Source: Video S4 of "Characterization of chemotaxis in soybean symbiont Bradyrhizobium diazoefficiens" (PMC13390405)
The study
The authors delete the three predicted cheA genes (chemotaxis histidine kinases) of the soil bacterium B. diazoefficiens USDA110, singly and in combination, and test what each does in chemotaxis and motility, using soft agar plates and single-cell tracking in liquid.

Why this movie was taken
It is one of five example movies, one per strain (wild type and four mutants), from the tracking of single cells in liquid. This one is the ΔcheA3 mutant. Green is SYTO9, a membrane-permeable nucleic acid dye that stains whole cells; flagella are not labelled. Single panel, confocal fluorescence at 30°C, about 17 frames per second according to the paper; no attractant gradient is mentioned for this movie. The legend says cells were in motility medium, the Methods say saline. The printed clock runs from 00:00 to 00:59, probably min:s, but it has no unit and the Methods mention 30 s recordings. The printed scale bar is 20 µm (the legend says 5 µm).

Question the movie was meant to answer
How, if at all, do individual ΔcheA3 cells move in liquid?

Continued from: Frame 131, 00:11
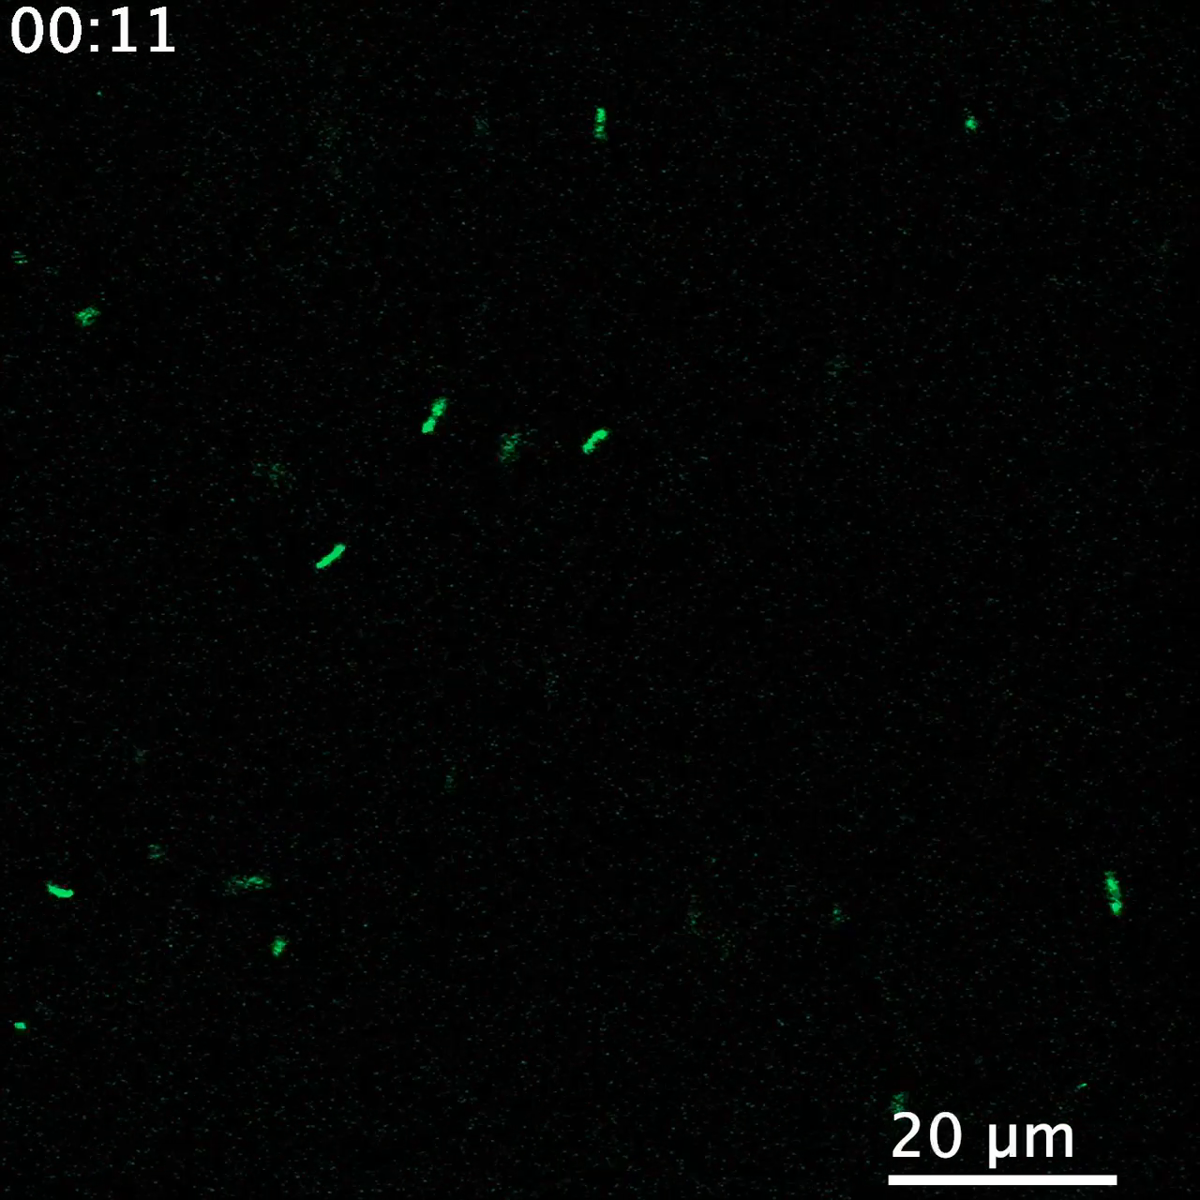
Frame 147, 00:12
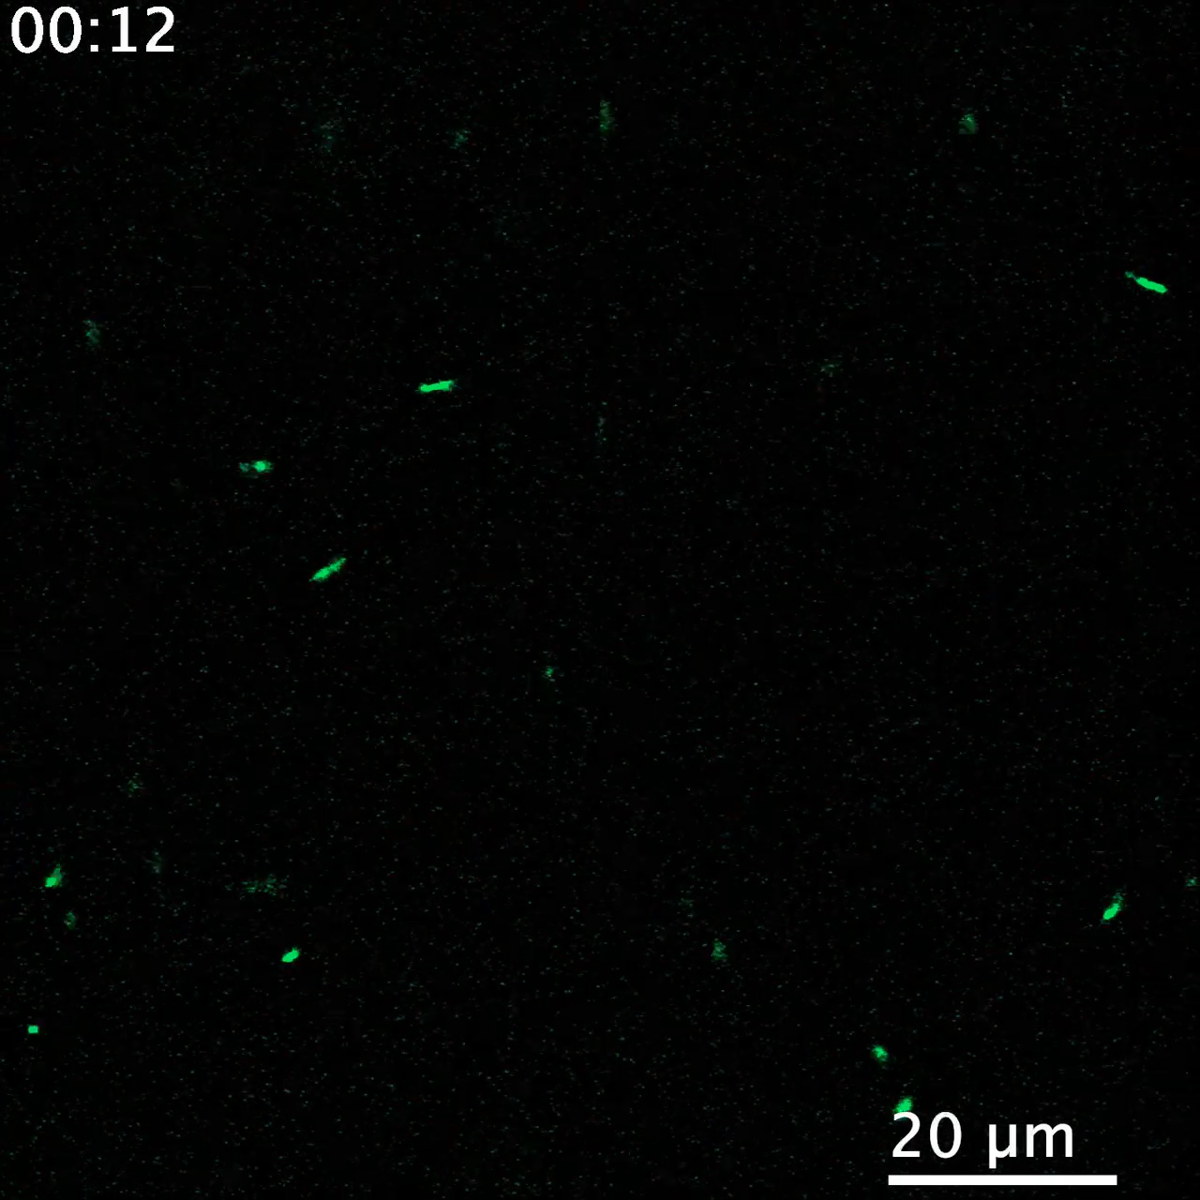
Most ΔcheA3 cells are still wandering thermally, while another probably swims. At the lower left a compact cell enters near the edge and moves obliquely toward the left-edge cell, about 7-8 µm in half a second, near 15 µm/s. Its first part is faint, so the link is less secure than for the runs just before.

Over about 1 s, some fourteen other cells shift roughly 0.2–2.5 µm in mixed directions, with an r.m.s. near 1.3 µm, which again gives about 0.35 µm²/s.

The largest of these shifts shows why distance alone is not swimming. The upper of the two central rods keeps moving the same way for about 2.5 µm while its long axis swings by about 50°, so it ends up travelling nearly sideways. A flagellum should push a rod mainly along its axis, and its central neighbour moves about 1.3 µm the opposite way, so shared flow is unlikely.

Depth again explains most arrivals and losses: the long rod near the right edge sharpens while shifting slowly, and the cell to the right of the central pair fades nearly in place.

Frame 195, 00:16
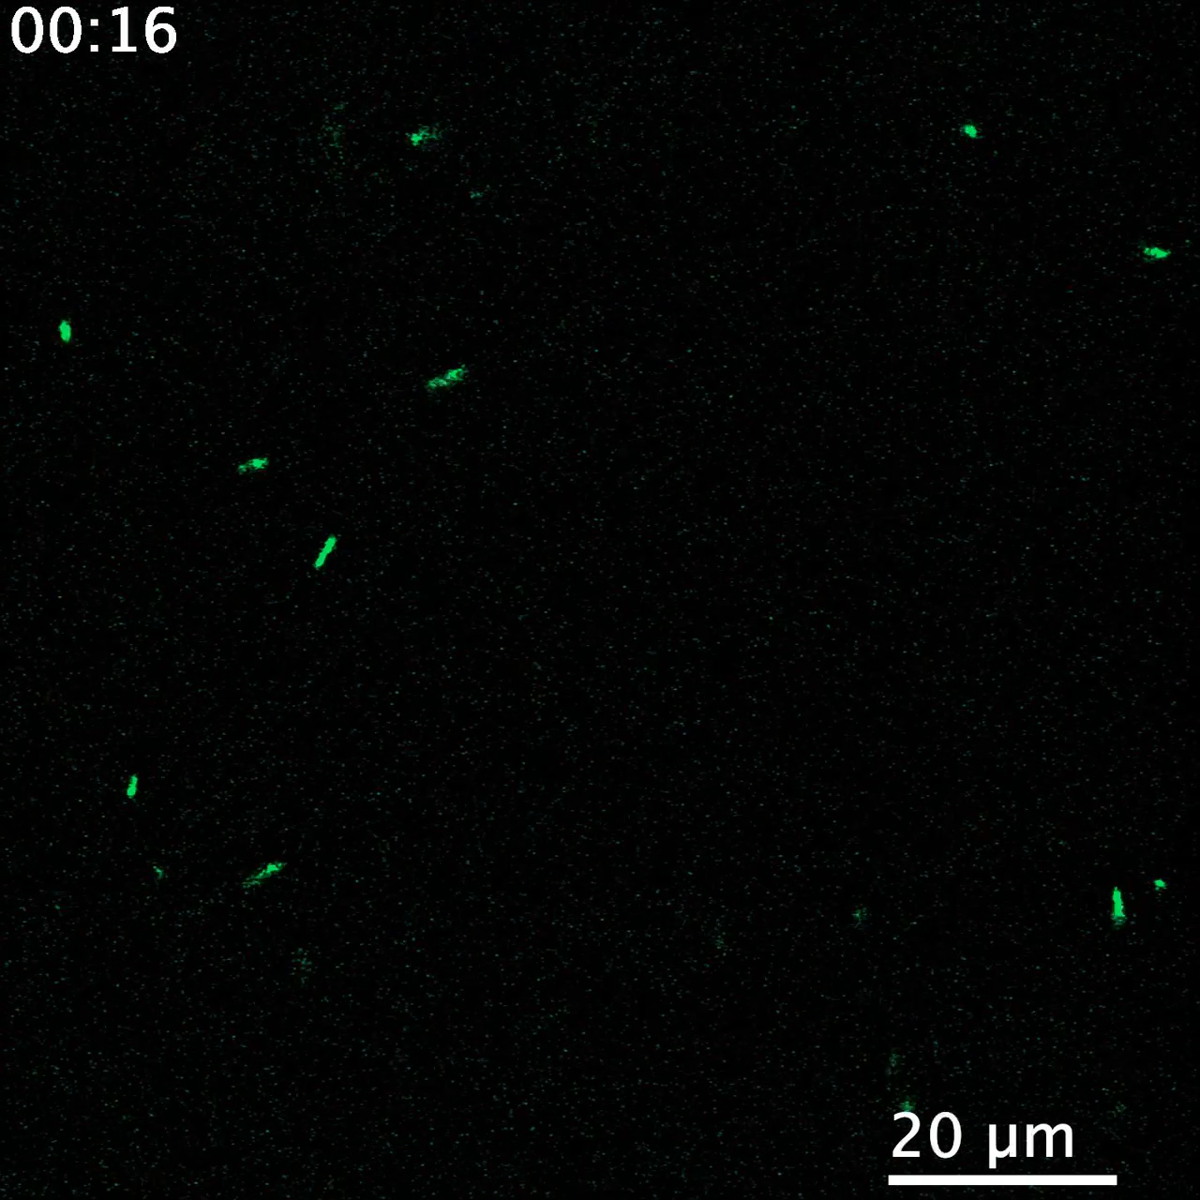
Apart from the small swimmer that reaches the left-edge cell and is lost there within the first fraction of a second, the ΔcheA3 cells show no traceable run, and they have spread little. Sixteen cells that can be matched across these 4 s moved about 0.2-2.9 µm, with an r.m.s. near 1.4 µm, no more than they covered in 1-2 s earlier. Steady swimming would have carried them several times farther. The implied diffusion, about 0.13 µm²/s, is below the earlier 0.35; the samples are small, and cells that stay in focus for 4 s are likely to be the least mobile.

Some cells may also be hindered. The rod left of the central pair dims and brightens repeatedly yet stays within about 0.5 µm, and a cell beside the scale bar barely shifts. Chance, a nearby surface or loose attachment could hold them.

Rotation continues without travel: the lower-right rod swings past vertical and back while its centre moves under 1 µm. Near the left edge, a hazy cell sharpens in place. Isolated flashes leave further swimmers possible.

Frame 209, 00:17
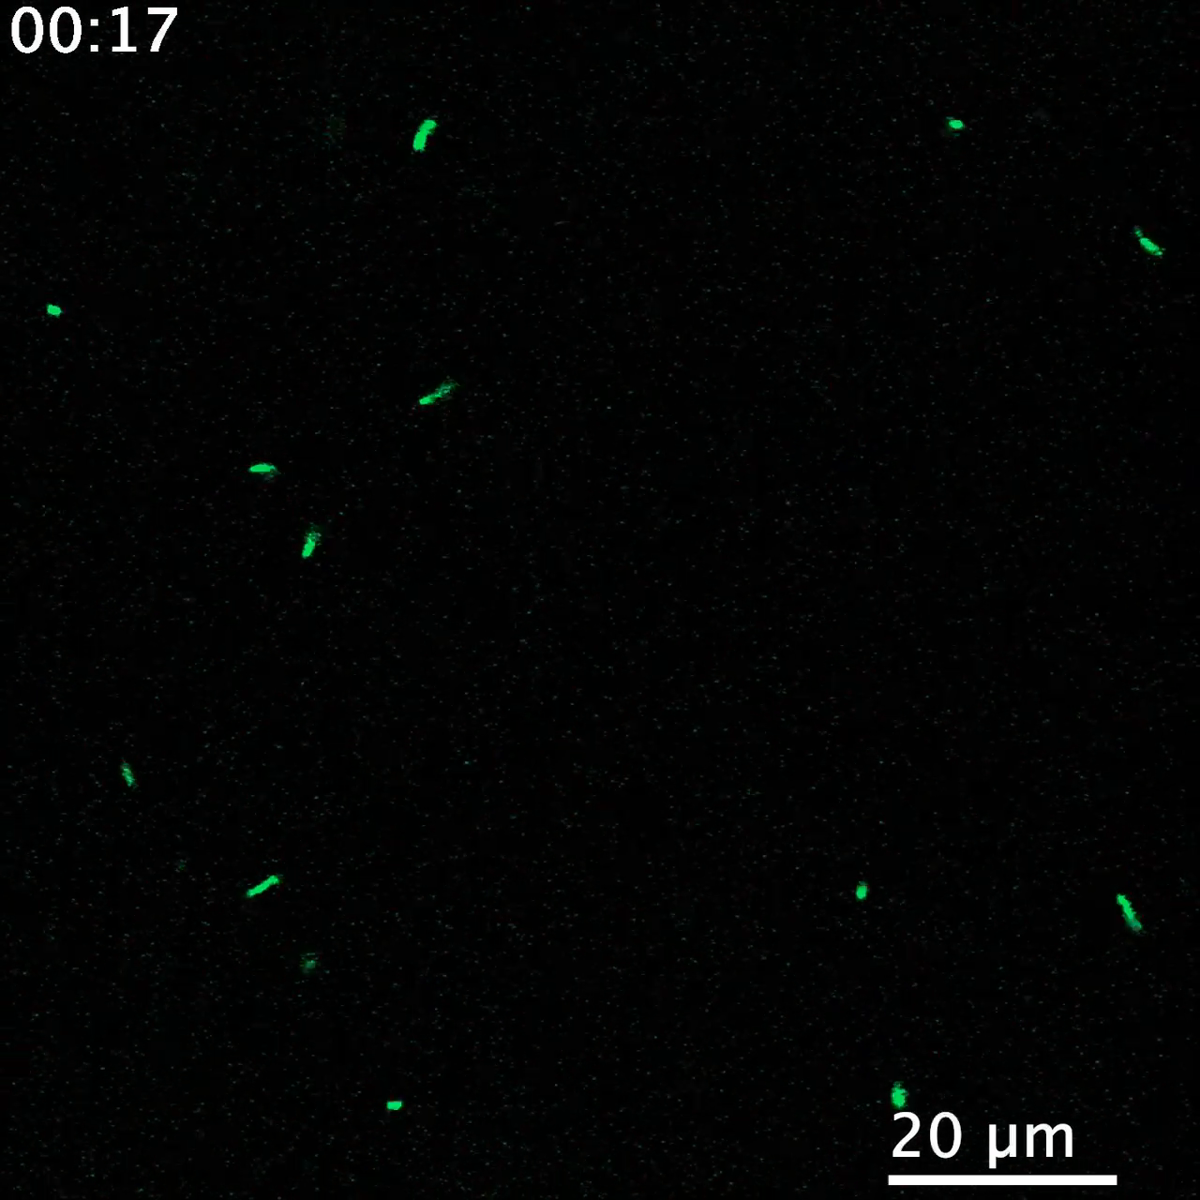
The ΔcheA3 cells that can be followed still wander as unpropelled rods. Over roughly 1-1.5 s, thirteen shift about 0.1-2.1 µm in mixed directions, with an r.m.s. near 1.3 µm. That gives about 0.3-0.4 µm²/s, so the low value in the last note was probably sampling rather than general hindrance. The faint cell just above the scale bar now drifts about 1 µm while sharpening, which weakens the suggestion that it is held.

Rotation again changes how cells appear without carrying them along. The rod near the top levels from haze into focus and swings steeply while its centre barely moves, and the left-edge cell shortens to a compact profile, probably by tilting.

No run can be traced this time. Two faint sightings on the right, about 7-8 µm apart, come less than 0.2 s apart. One cell would have needed over 40 µm/s, faster than the swimmers seen so far, so two different cells are the likelier reading. A compact cell also appears abruptly low in the open liquid.

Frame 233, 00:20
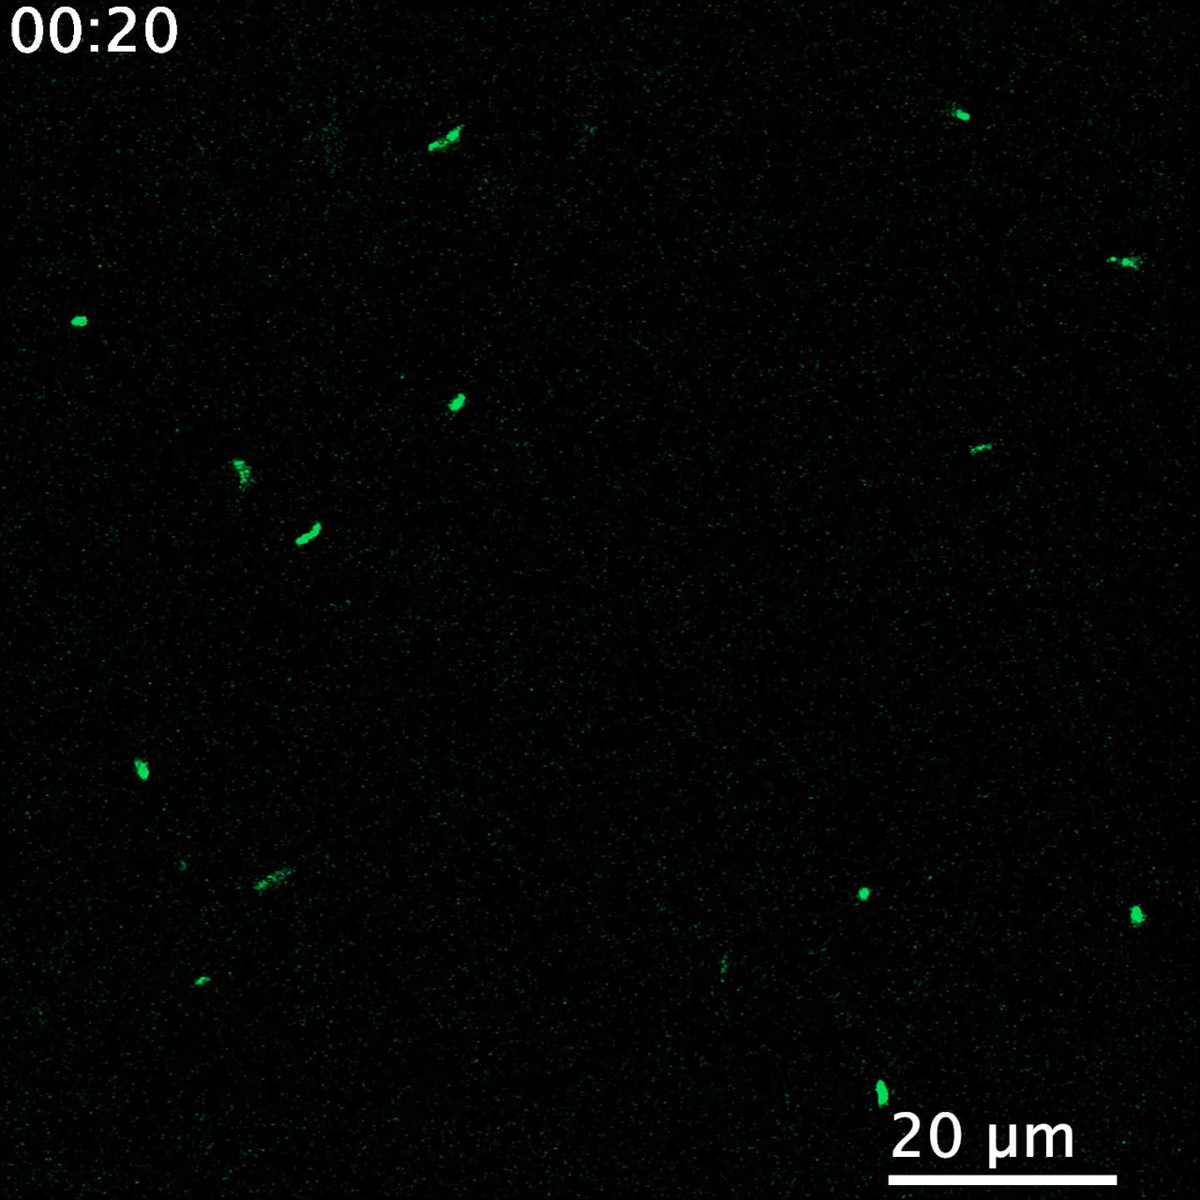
The ΔcheA3 cells that can be followed are still moving thermally. Over about 2 s, twelve shift roughly 0.3-2.5 µm in mixed directions, with an r.m.s. near 1.6 µm, giving about 0.3 µm²/s, in line with most earlier estimates.

The left-edge cell comes nearest to a run, moving nearly 3 µm toward the middle. It fades and reorients on the way, then slips back slightly, so it shows no sustained push along its axis. Rotation is again clearer than travel: the lower of the central pair swings by about 35° while its centre moves under 1 µm, and its neighbour turns from nearly level to steep through a hazy phase. The long rod near the lower right shortens to about half, probably by tilting, while the one at lower left dims along its whole length as it leaves the plane.

One rod at the right and a compact cell at lower left appear abruptly. Either could be a swimmer, but neither has a traceable path, so CheA3's role in turning stays untested.

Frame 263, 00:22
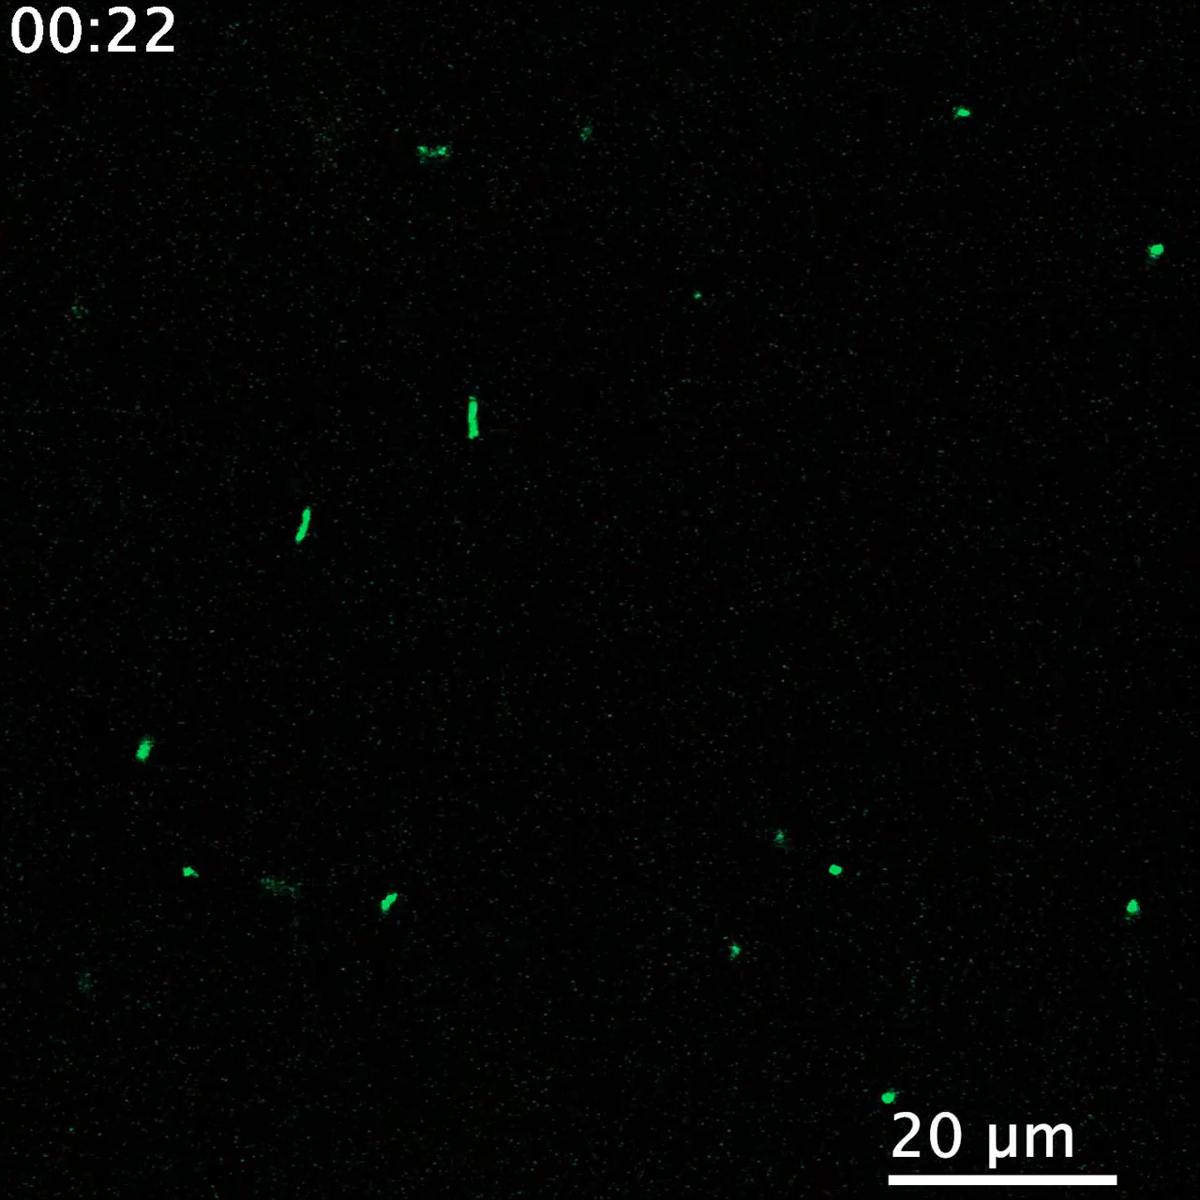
One ΔcheA3 cell now swims and changes direction in view. A compact cell above the scale bar comes into focus while moving away from the bar, covering nearly 6 µm in half a second. It slows, backs up about 2 µm, then sets off again on a new heading at about 20 µm/s for nearly 7 µm, stops within 0.2 s and is lost. Each step is several times what diffusion allows, and no second cell shares its path. In other work, this species turns mainly by reversing, sometimes with a flick (PMC4823718), and this path looks like that. Flagella can thus still drive and redirect a cell without CheA3, though one cell says nothing about how often.

A moment later a similar cell, perhaps the same one refocused, runs on in nearly the same direction at about 22 µm/s, passing close beside an idle cell.

Fourteen other cells shift about 0.3-3.3 µm over roughly 2 s, matching the earlier diffusion. The upper central rod appears nearly end-on, then tilts into the plane to show about 3.5 µm of length while its centre moves under 2 µm.

